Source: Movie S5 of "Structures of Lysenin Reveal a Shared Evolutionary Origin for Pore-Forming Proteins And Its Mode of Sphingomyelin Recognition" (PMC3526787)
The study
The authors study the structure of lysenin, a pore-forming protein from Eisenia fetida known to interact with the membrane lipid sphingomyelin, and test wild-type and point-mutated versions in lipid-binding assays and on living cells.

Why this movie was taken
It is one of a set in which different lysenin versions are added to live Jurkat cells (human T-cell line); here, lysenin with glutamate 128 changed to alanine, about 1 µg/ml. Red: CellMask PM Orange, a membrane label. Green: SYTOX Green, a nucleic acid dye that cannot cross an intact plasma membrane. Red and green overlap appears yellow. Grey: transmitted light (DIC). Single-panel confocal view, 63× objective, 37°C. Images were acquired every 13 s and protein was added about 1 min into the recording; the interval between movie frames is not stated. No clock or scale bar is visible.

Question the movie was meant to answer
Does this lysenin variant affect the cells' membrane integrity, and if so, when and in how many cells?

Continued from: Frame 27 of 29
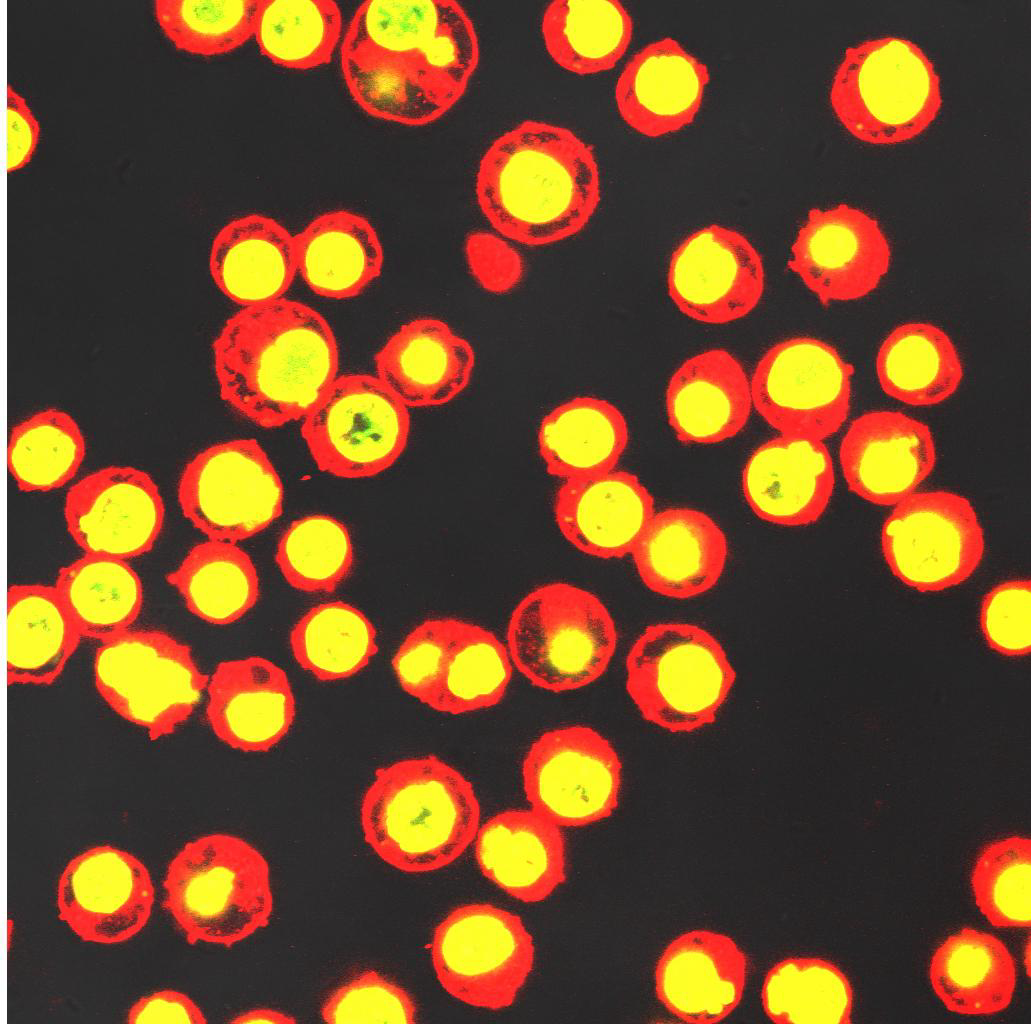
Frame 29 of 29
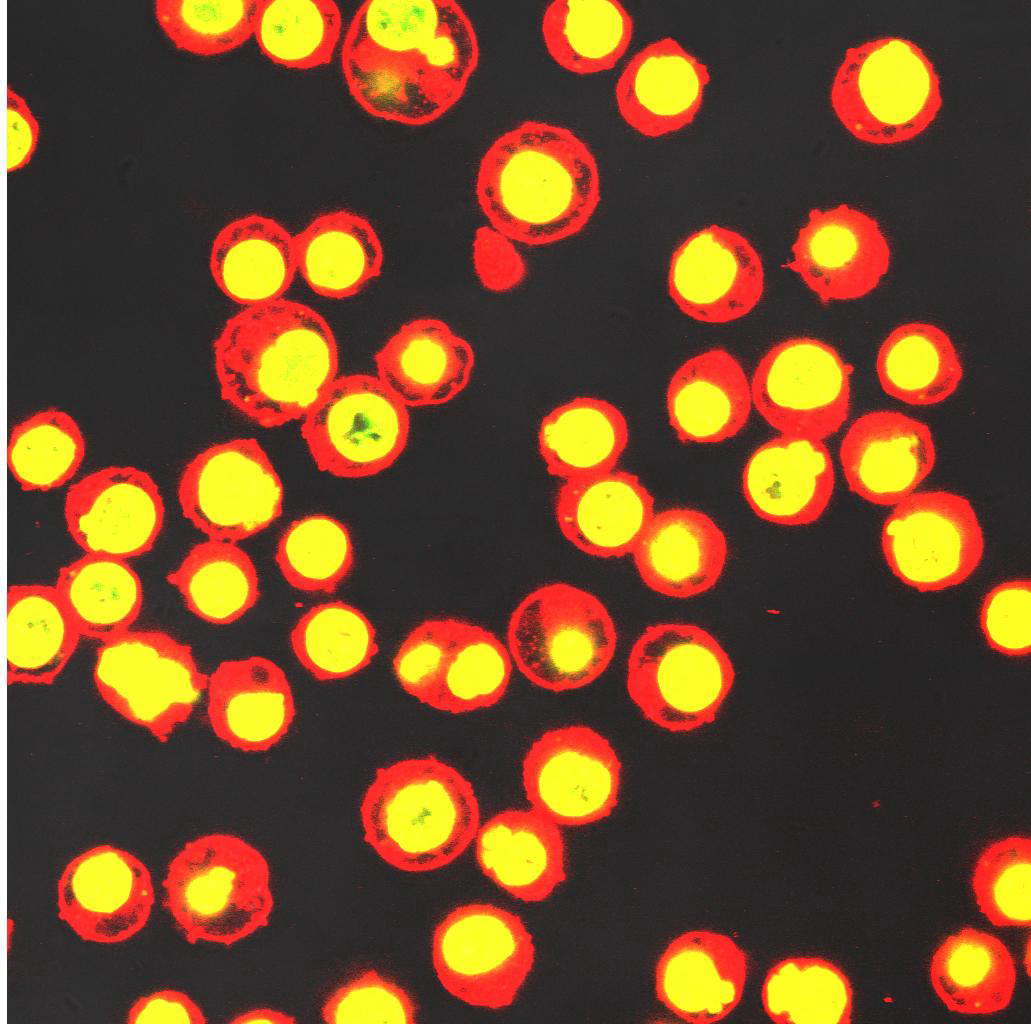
The permeabilised population ends the recording in a near-steady state, with no visible recovery and only slow further nuclear staining. In the largest latecomers the last SYTOX-only patches shrink a little more, while their smaller neighbour keeps its main dark spaces. Outlines and sizes hold, so the leaky cells remain intact as bodies, probably because the cytoskeleton supports them and solutes can equilibrate.

The SYTOX-negative body swings away from its large neighbour and returns to touch it. That return favours a thin tether or adhesion over the slow drift I left open, although fluid movement could also do this.

Overall, every nucleated cell in view lost its dye barrier, after swelling and at staggered times. This suggests that E128A still binds, assembles and forms functional pores, so glutamate 128 is probably not essential for permeabilisation at this dose. The movie shows neither the toxin nor its pores, and comparing potency requires wild-type and untreated cells.

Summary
Jurkat cells stay in volume balance and exclude SYTOX Green only while the plasma membrane is sealed. Lysenin is known to bind sphingomyelin, oligomerise and insert as a pore; Glu128 is among the residues that contact the lipid in the monomer (PMC4823867). In frame 1, CellMask outlines microvillus-bearing cells with dim nuclei. Between frames 2 and 3 about seven loose cells and fragments were swept away and the rest began to swell. By frame 5 radius had grown about 20%, the surface had smoothed and the first nuclei had lit up, consistent with ion leak and water entry preceding dye entry. A finished pore is 1.6–2.5 nm wide inside (PMC4865846), probably enough for a small dye, so the delay may mean few pores at first. By frame 7 about three-quarters of the cells were open. About four still excluded SYTOX at frame 11, and none by frame 15. Opened cells stopped enlarging and kept their outlines to frame 29, nuclei loaded towards display saturation, and no recovery was visible.

Timing can only be given in frames. The sweep and the swelling place the addition most likely between frames 2 and 3. At 13 s per frame that is 13–26 s, not the stated minute, so either movie frames were skipped or trimmed or "about 1 min" is loose. At that rate frame 7 would be about a minute, and frame 15 under three minutes, after addition.

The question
Yes. Cells exposed to E128A lost membrane integrity: sealed in frame 1, about seven open by frame 5, roughly three-quarters (39 of 51) by frame 7, and every nucleated cell in view by frame 15, persisting to frame 29. Time after addition is uncertain because the frame interval is unknown. Attribution to the toxin is probable: failure was rapid and shared, and in the companion movie that is, by file order, the Tyr24/Tyr26 double mutant, most cells kept excluding SYTOX for all 39 frames, so imaging and dyes alone do not open them. No untreated control was available. In the companion that is probably wild type, half of the final SYTOX area was reached by frame 4, against frame 7 here, and dye entered while cells were still swelling. E128A may therefore be slower than wild type, if frame intervals and doses match. The movie shows neither binding nor pores.

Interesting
1. Internal CellMask clusters, probably recycling endosomes, became smaller and scattered in swollen cells that were still sealed (frame 1 versus 7), to about half their area in several cells but much less in others. Endosomes may have fused with the surface to supply or repair membrane; bleaching or focus change could mimic this. Confidence: low to moderate. Test: z-stacks with Rab11 and surface LAMP1 markers, with and without external calcium.

2. The two dyes did not enter in a fixed order. In most cells both rose in the same frame step, in several CellMask stained the cytoplasm while the nucleus was dim, and in at least two large cells nuclear SYTOX led. Openings may differ between cells in how readily each dye passes, or lipid scrambling may carry CellMask inward. Confidence: moderate for the variation, low for the cause. Test: faster imaging with sized dextrans and annexin V.

3. Dividing cells may respond differently. One of the first two cells to open had crescent-shaped, probably mitotic chromatin, as did an early opener in a companion movie. Two joined cells with condensed nuclei became one body between frames 3 and 4, with two nuclei by frame 6, and two joined pairs merged in the same way in another companion. Swelling may have reopened bridges between daughters, or separate cells fused. Confidence: moderate to high for the merger, low for mitotic sensitivity and for the route. Test: chromatin and midbody markers, mixed cytoplasmic labels, and hypotonic swelling without toxin.

